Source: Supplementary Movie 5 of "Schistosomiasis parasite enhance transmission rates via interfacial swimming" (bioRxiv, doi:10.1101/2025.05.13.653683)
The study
The authors film cercariae, the free-swimming larvae of the parasite Schistosoma that infect humans through the skin, in the laboratory and at field sites in Senegal. They combine this with physical models to ask how the larvae move through water.

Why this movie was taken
It belongs to the description of swimming in small containers. The larvae come from infected laboratory snails (Schistosoma mansoni) and are unlabelled, with no treatment stated. A clear cuvette of artificial pond water, about 1 cm wide, is filmed from the side under diffuse LED light, so objects appear bright on a dark background; not every bright speck need be a larva. Single view, opening with a title card. The frames are labelled "speed 10x"; no clock is printed. Scale bar 0.25 cm. Unsure: movie numbers in the text and caption list do not agree; the matching caption describes several cercariae viewed horizontally, but the file could instead be a recording of one cercaria with the camera tilted.

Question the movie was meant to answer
Where in the water are the cercariae found over time, and how do they move there?

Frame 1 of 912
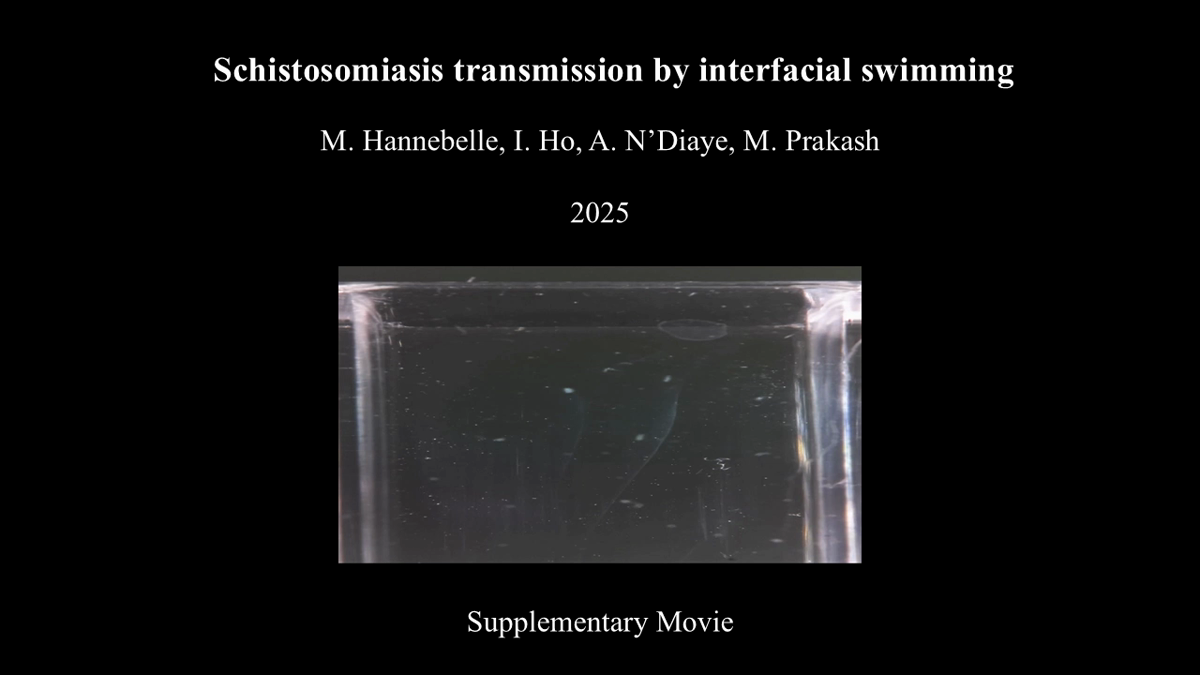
The system is a population of Schistosoma cercariae, the short-lived larvae that leave the snail and must find human skin. From other work, each is about half a millimetre long, with a head carrying the penetration glands and a muscular tail ending in a fork. The larva does not feed and runs on stored glycogen, so each bout of swimming spends a fixed budget. It is slightly denser than water: it sinks passively between bouts and typically climbs tail-first, the beating stem and fork providing thrust. Alternating the two can keep it high in the water, where a host is likely to enter. The experiment asks whether larvae hover this way, settle, or gather at the air-water surface, where staying up might cost less.

No behaviour can be read yet, because this is a title card with one still of the cuvette. Small bright bodies, several of them elongated, lie scattered through the water below the surface line, with a few near it, so the still shows no clear gathering at the top. Without motion, living larvae cannot be separated from debris or marks on the wall. The card's "interfacial swimming" is the authors' conclusion, which the coming frames must support: larvae should rise under their own power and stay at the surface.

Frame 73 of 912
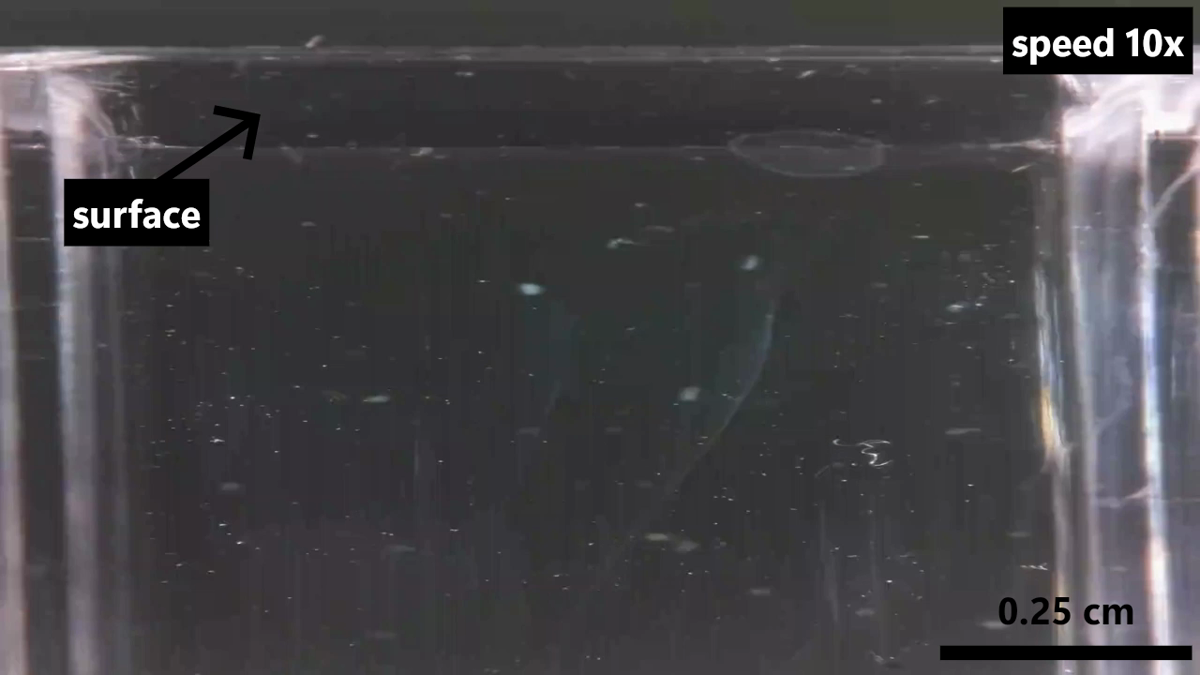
The larvae have not yet shown any behaviour, because this is the first view of the cuvette after the title card and the larger bodies sit where they did in the still. That agreement could mean the still came from near this moment, or that these objects are stuck to the wall, so it says nothing about swimming or rest.

The "surface" arrow corrects my earlier reading of a single line: the interface appears to be the band between two horizontal edges, probably seen obliquely. Small elongated bodies within it could therefore be larvae at the air-water interface, though wall marks could also appear there.

The scale bar helps sort candidates. A whole cercaria should span about a fifth of the bar, so the finest specks are too small and are probably debris. Larger bodies and short streaks remain plausible larvae, especially since a thin tail may scatter little light. Self-propelled movement would be the deciding evidence.

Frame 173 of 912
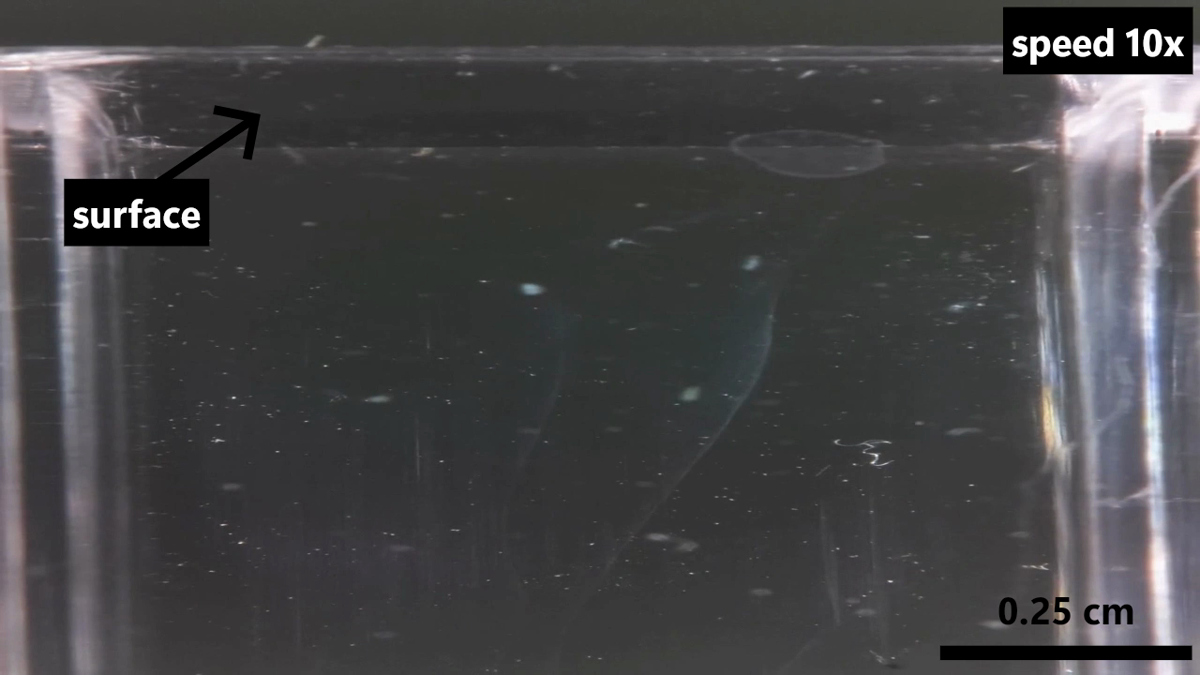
A single cercaria is swimming in circles along the air-water interface. Over this half minute (if playback is 30 frames per second) it completes roughly two and a half circuits, each about 4 to 5 mm wide and lasting about 11 seconds, at about 1.1 mm per second. It moves toward the opposite wall on the upper leg and returns on the lower leg, always in the same sense; the loops look flat because the surface is seen obliquely. It appears as two close parallel streaks, probably its body and the reflection in the underside of the surface. The brighter, wider end trails, so it swims tail-first, as known for circling cercariae from other work (PMC2632657).

Near the end it stops for about two seconds. Its head end dips slightly while the tail end stays at the surface, and then it swims on.

The water is moving too: fine specks descend beside the opposite wall at about 0.2 mm per second. The larger bodies hold still in that flow, so they are probably stuck to the wall. A bright speck at the surface drifts at only about 0.04 mm per second, so flow does not carry the larva round.

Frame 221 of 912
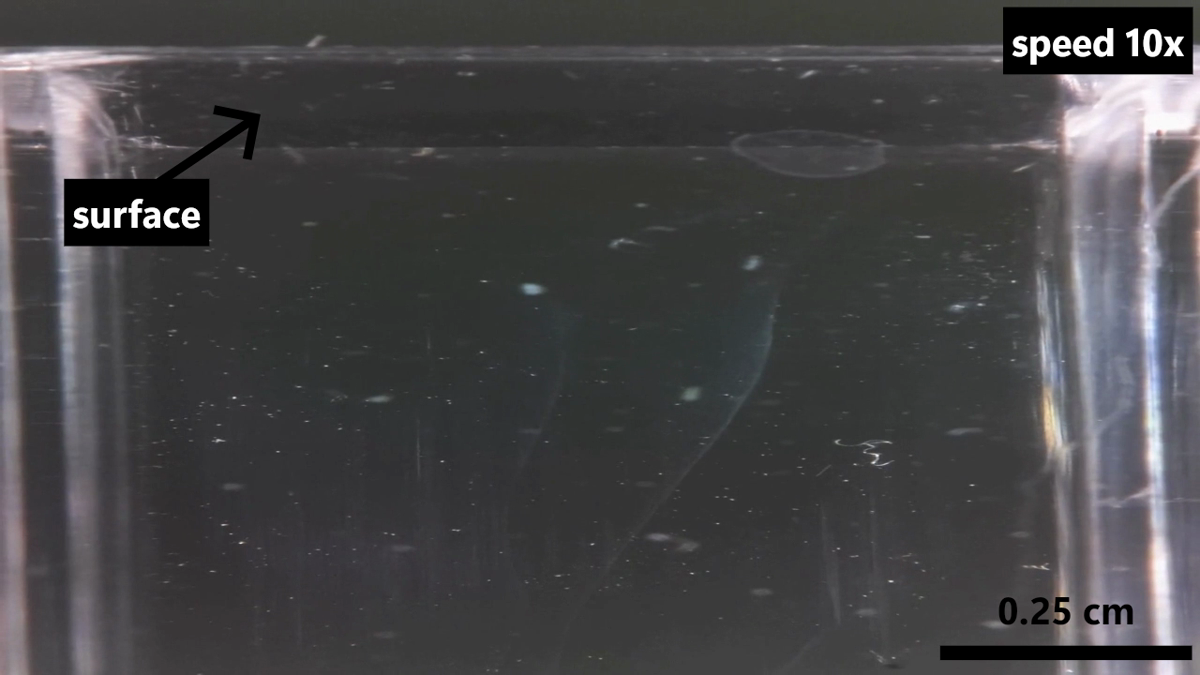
The cercaria keeps circling at the interface and shifts its circuits toward the wall beside the label. After its stop it swims on, turns near mid-width and runs back more than 5 mm. It then rests for about three seconds near the upper edge of the surface band before starting another, smaller loop about 2.5 mm wide. The sense of turning is unchanged.

The rest matters, because a cercaria is denser than water and should sink when it stops beating. The larva instead stays in the surface band and swims off again from the same place, so the interface probably helps to hold it.

Fine specks in the water now show more of the circulation, rising on the label side and sinking along the opposite wall at around 0.2 mm per second. The flow is much slower than the larva's runs of about 1 mm per second and cannot reverse direction every few seconds, so active swimming is the likely cause. The bodies that ignore this flow are very probably marks or stuck debris.

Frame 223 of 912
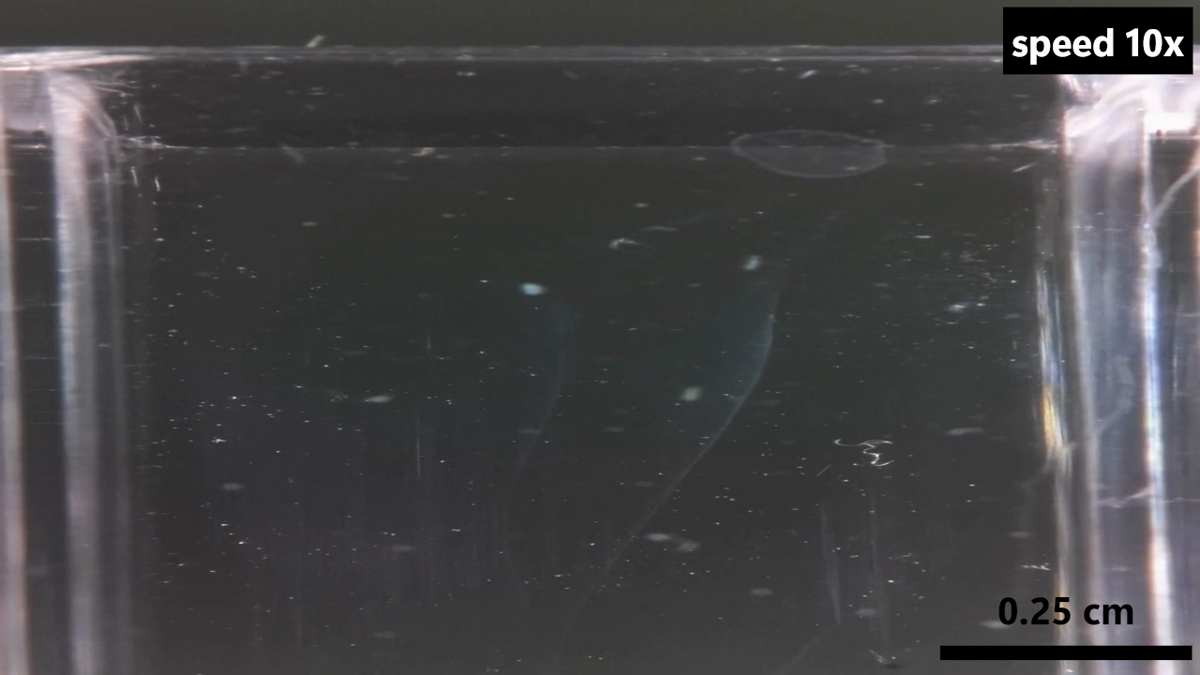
The cercaria is swimming along the surface toward the wall where the label was. In this step of about 0.7 seconds of real time (at 30 frames per second), its paired streaks advance about 0.6 mm, or roughly 0.95 mm per second, and move slightly down the surface band. That is the return leg of the loop it had begun, taken at an ordinary cruising speed.

Removal of the label uncovers two short, nearly upright bodies beside the wall, just under the surface band. Each is about 0.15 to 0.2 mm long, shorter than a whole cercaria but close to the size of its head. They do not move in this step. A resting larva could look like this, but so could scratches or fibres near the corner; the swimmer itself looks different, being paired, elongated and confined to the band.

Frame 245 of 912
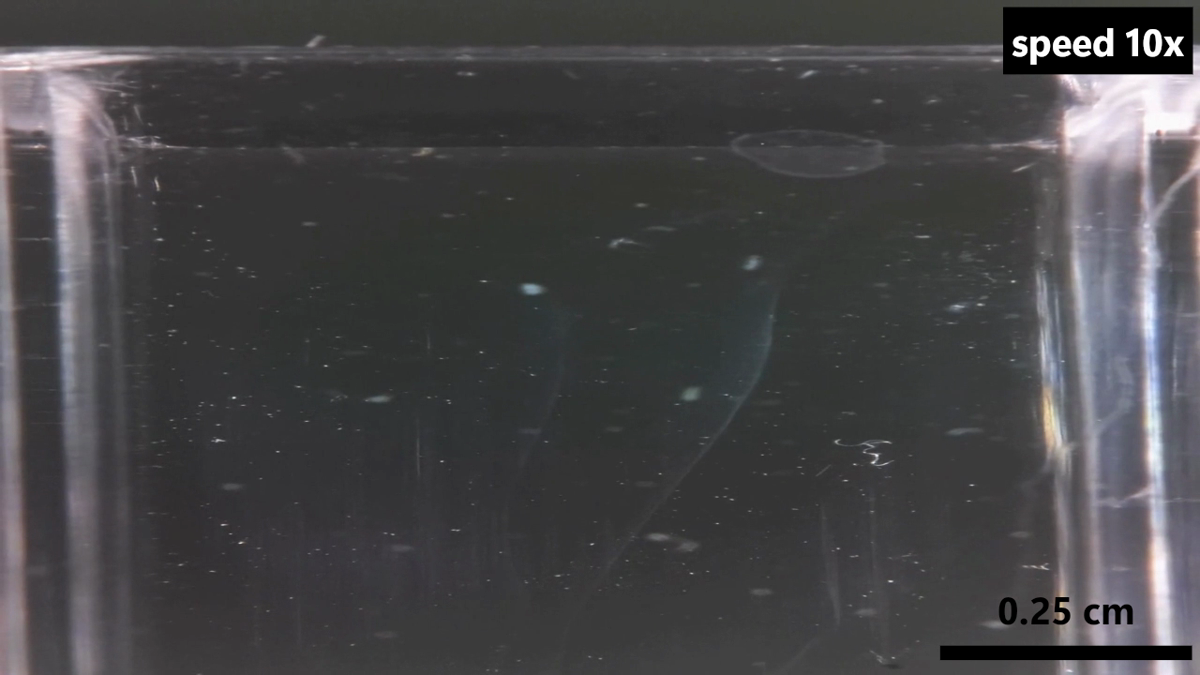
The cercaria reaches the wall beside the two upright bodies and stays there. Early in this stretch of about seven seconds (at 30 frames per second) its streaks run on toward the wall. Near the end it reappears as a compact pair of spots close against the wall, still within the surface band. The pair is now stacked rather than stretched sideways, so the body is probably seen nearly end-on, pointing along the wall.

The wall breaks the circling: an unobstructed larva would have turned back by now. It may be pushing against the wall, resting, or caught in the curved edge of the water there. A grip with its ventral sucker is also possible, and none of these is resolved.

The two upright bodies keep their place, tilt and spacing while the larva arrives, so they are probably scratches or fibres.

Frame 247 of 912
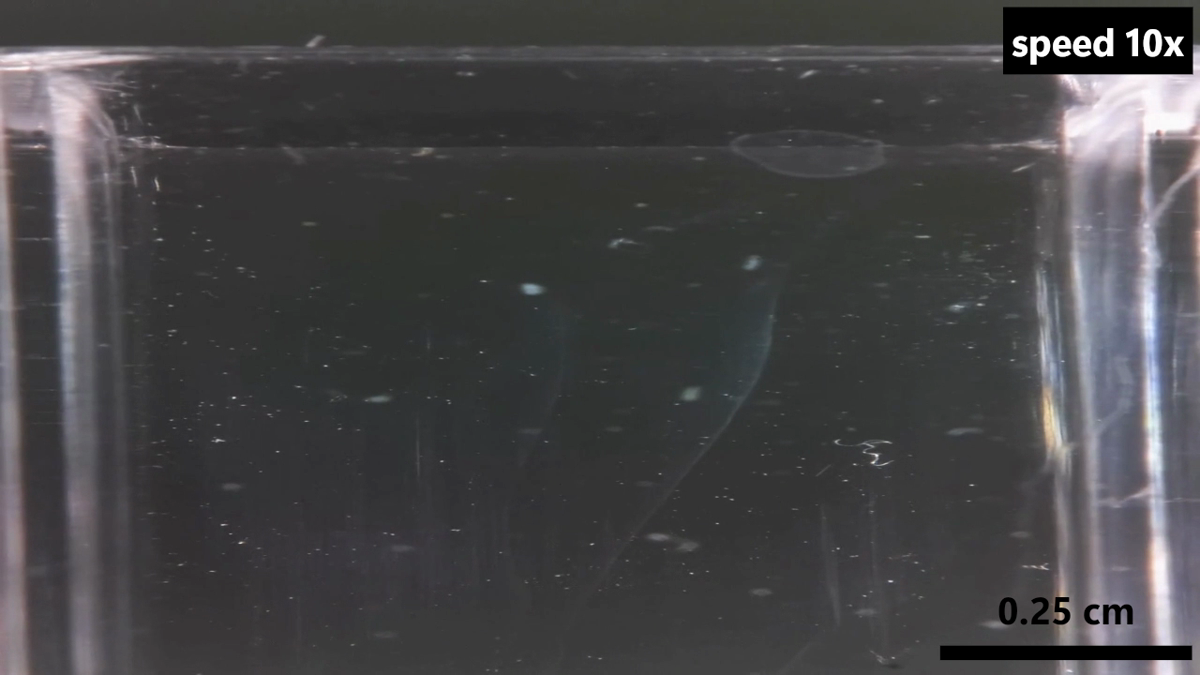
The cercaria remains at the wall within the surface band. In this step of about 0.7 seconds (at 30 frames per second) it shifts by less than its own length, whereas its usual runs would have carried it more than half a millimetre. Its free circling is therefore still interrupted.

The interval is too short to tell rest from pushing against the wall, because a sinking larva would move less than a tenth of a millimetre. The bodies in the water and the two upright bodies stay where they were, as expected for marks or stuck debris.

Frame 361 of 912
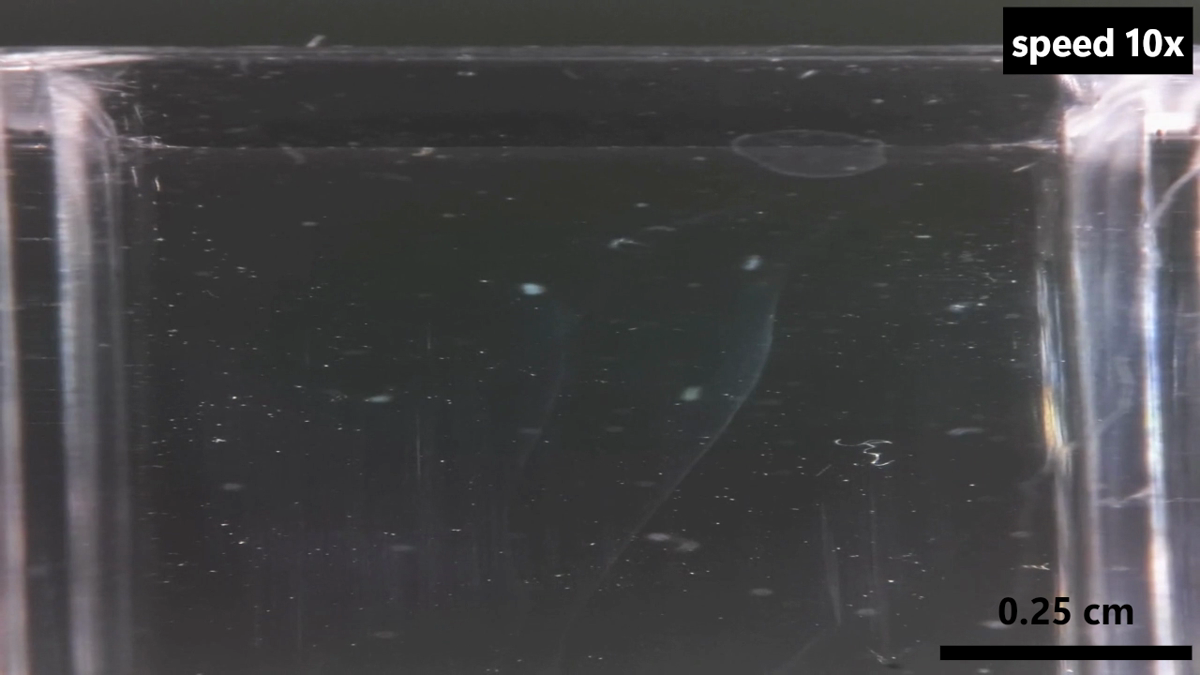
The cercaria spends most of this 38-second stretch (at 30 frames per second) at the wall, without sinking away. For about 25 seconds it shifts about beside the wall within the surface band. Partway through it lies still for nearly three seconds as a slim, straight body about 0.4 mm long, the length of a cercaria. It then breaks free and makes one loop about 2.5 mm wide in the same sense as before. The loop brings it back to the same wall for another five seconds.

The wall probably traps the larva temporarily: a swimmer that turns gently in one sense keeps running back into it. The curved water edge or active attachment could add to this.

In the water below, fine specks circulate, rising on this side, crossing under the surface and descending by the opposite wall at roughly 0.1 to 0.3 mm per second. No body of larval size travels with them. The larger bodies and curled thread stay fixed in moving water, so they are very probably stuck to the wall.

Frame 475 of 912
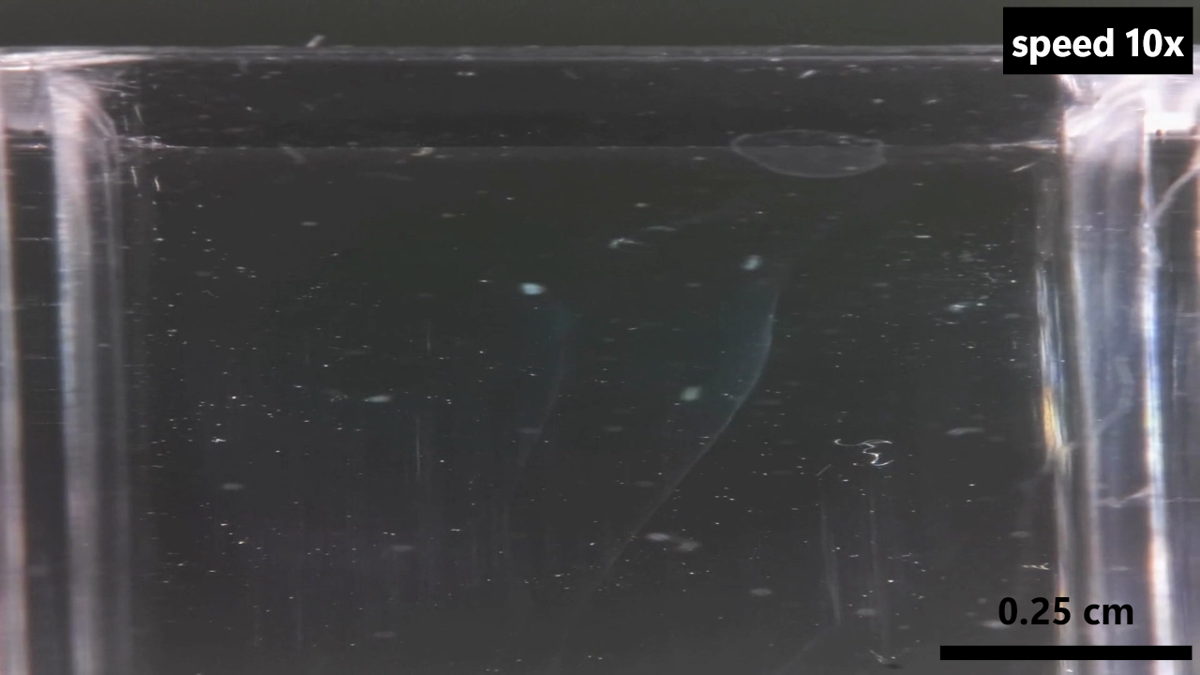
The cercaria leaves the wall and crosses the cuvette in a chain of loops along the interface. Over about 38 seconds of real time (at 30 frames per second) it makes nearly four circuits, each 9 to 11 seconds long and about 3.5 to 5.5 mm wide, at about 1.3 mm per second. Every circuit turns in the same sense, outward along the upper leg and back along the lower leg. Each ends closer to the opposite wall, so the centre moves about 4 mm in half a minute. Near the end it pauses for about two seconds on the lower leg, then resumes.

The constant turning sense suggests that the gait itself is asymmetric, rather than the walls steering the larva. Specks just below the surface move the same way as the loop centres, at about 0.2 to 0.3 mm per second, so flow may help shift the loops. It cannot drive the circling, because the larva runs with and against it at similar speeds.

The two streaks nearly meet at the leading end, while the brighter trailing ends lie apart. This fits a tail-first swimmer with its tail tip near the surface and its head slightly below, seen with its reflection. The tail beat is too fast to resolve at this speed-up.

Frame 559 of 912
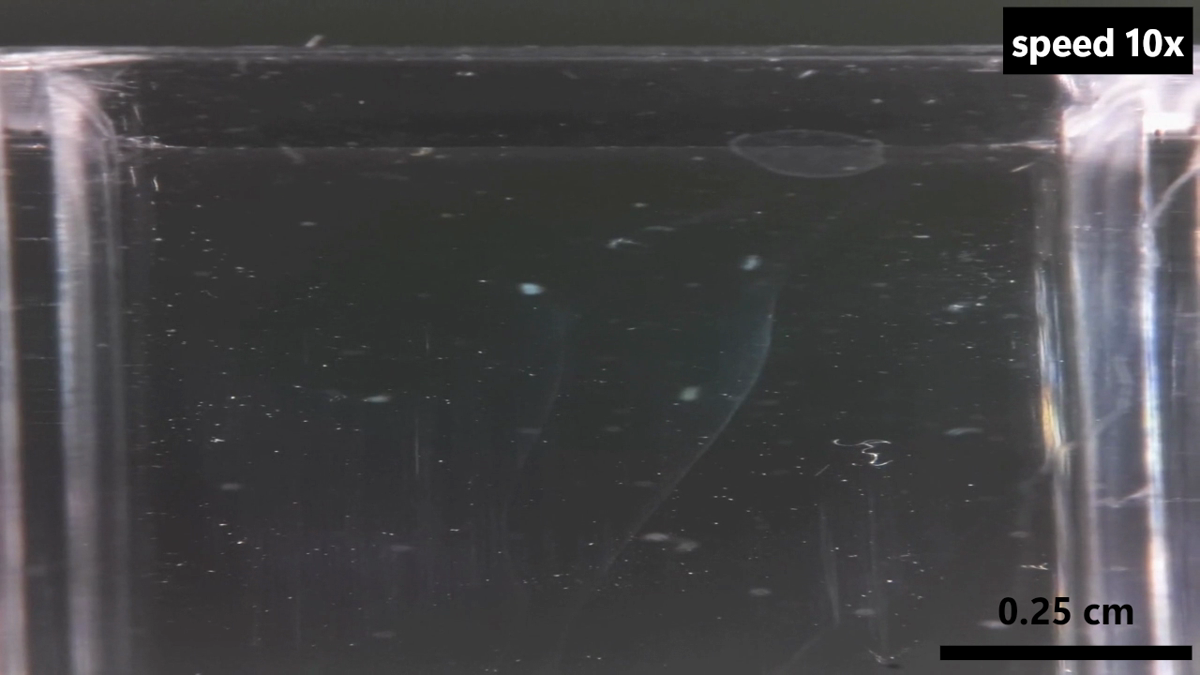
The same cercaria circles in the half of the cuvette nearer the opposite wall. In about 28 seconds (at 30 frames per second) it makes more than two circuits, about 3.5 to 4 mm wide and 9 to 12 seconds each, at about 1.15 mm per second. The loops stop advancing sideways once they reach that wall and shift toward the upper edge of the surface band. The turning sense does not change.

Close to the end it stops for about two seconds, on its way toward the wall. Its body straightens to nearly half a millimetre and its brighter head end sinks a little, while the tail end stays at the surface. It then swims on in the same direction. This is how a denser larva should look if it stops beating while its tail is held at the interface. Surface tension could hold the tail, but friction with the water alone may slow so short a fall.

The marks in the band stay fixed, and a speck drifting on the surface moves about twenty times more slowly than the larva. Active swimming is therefore the best explanation.

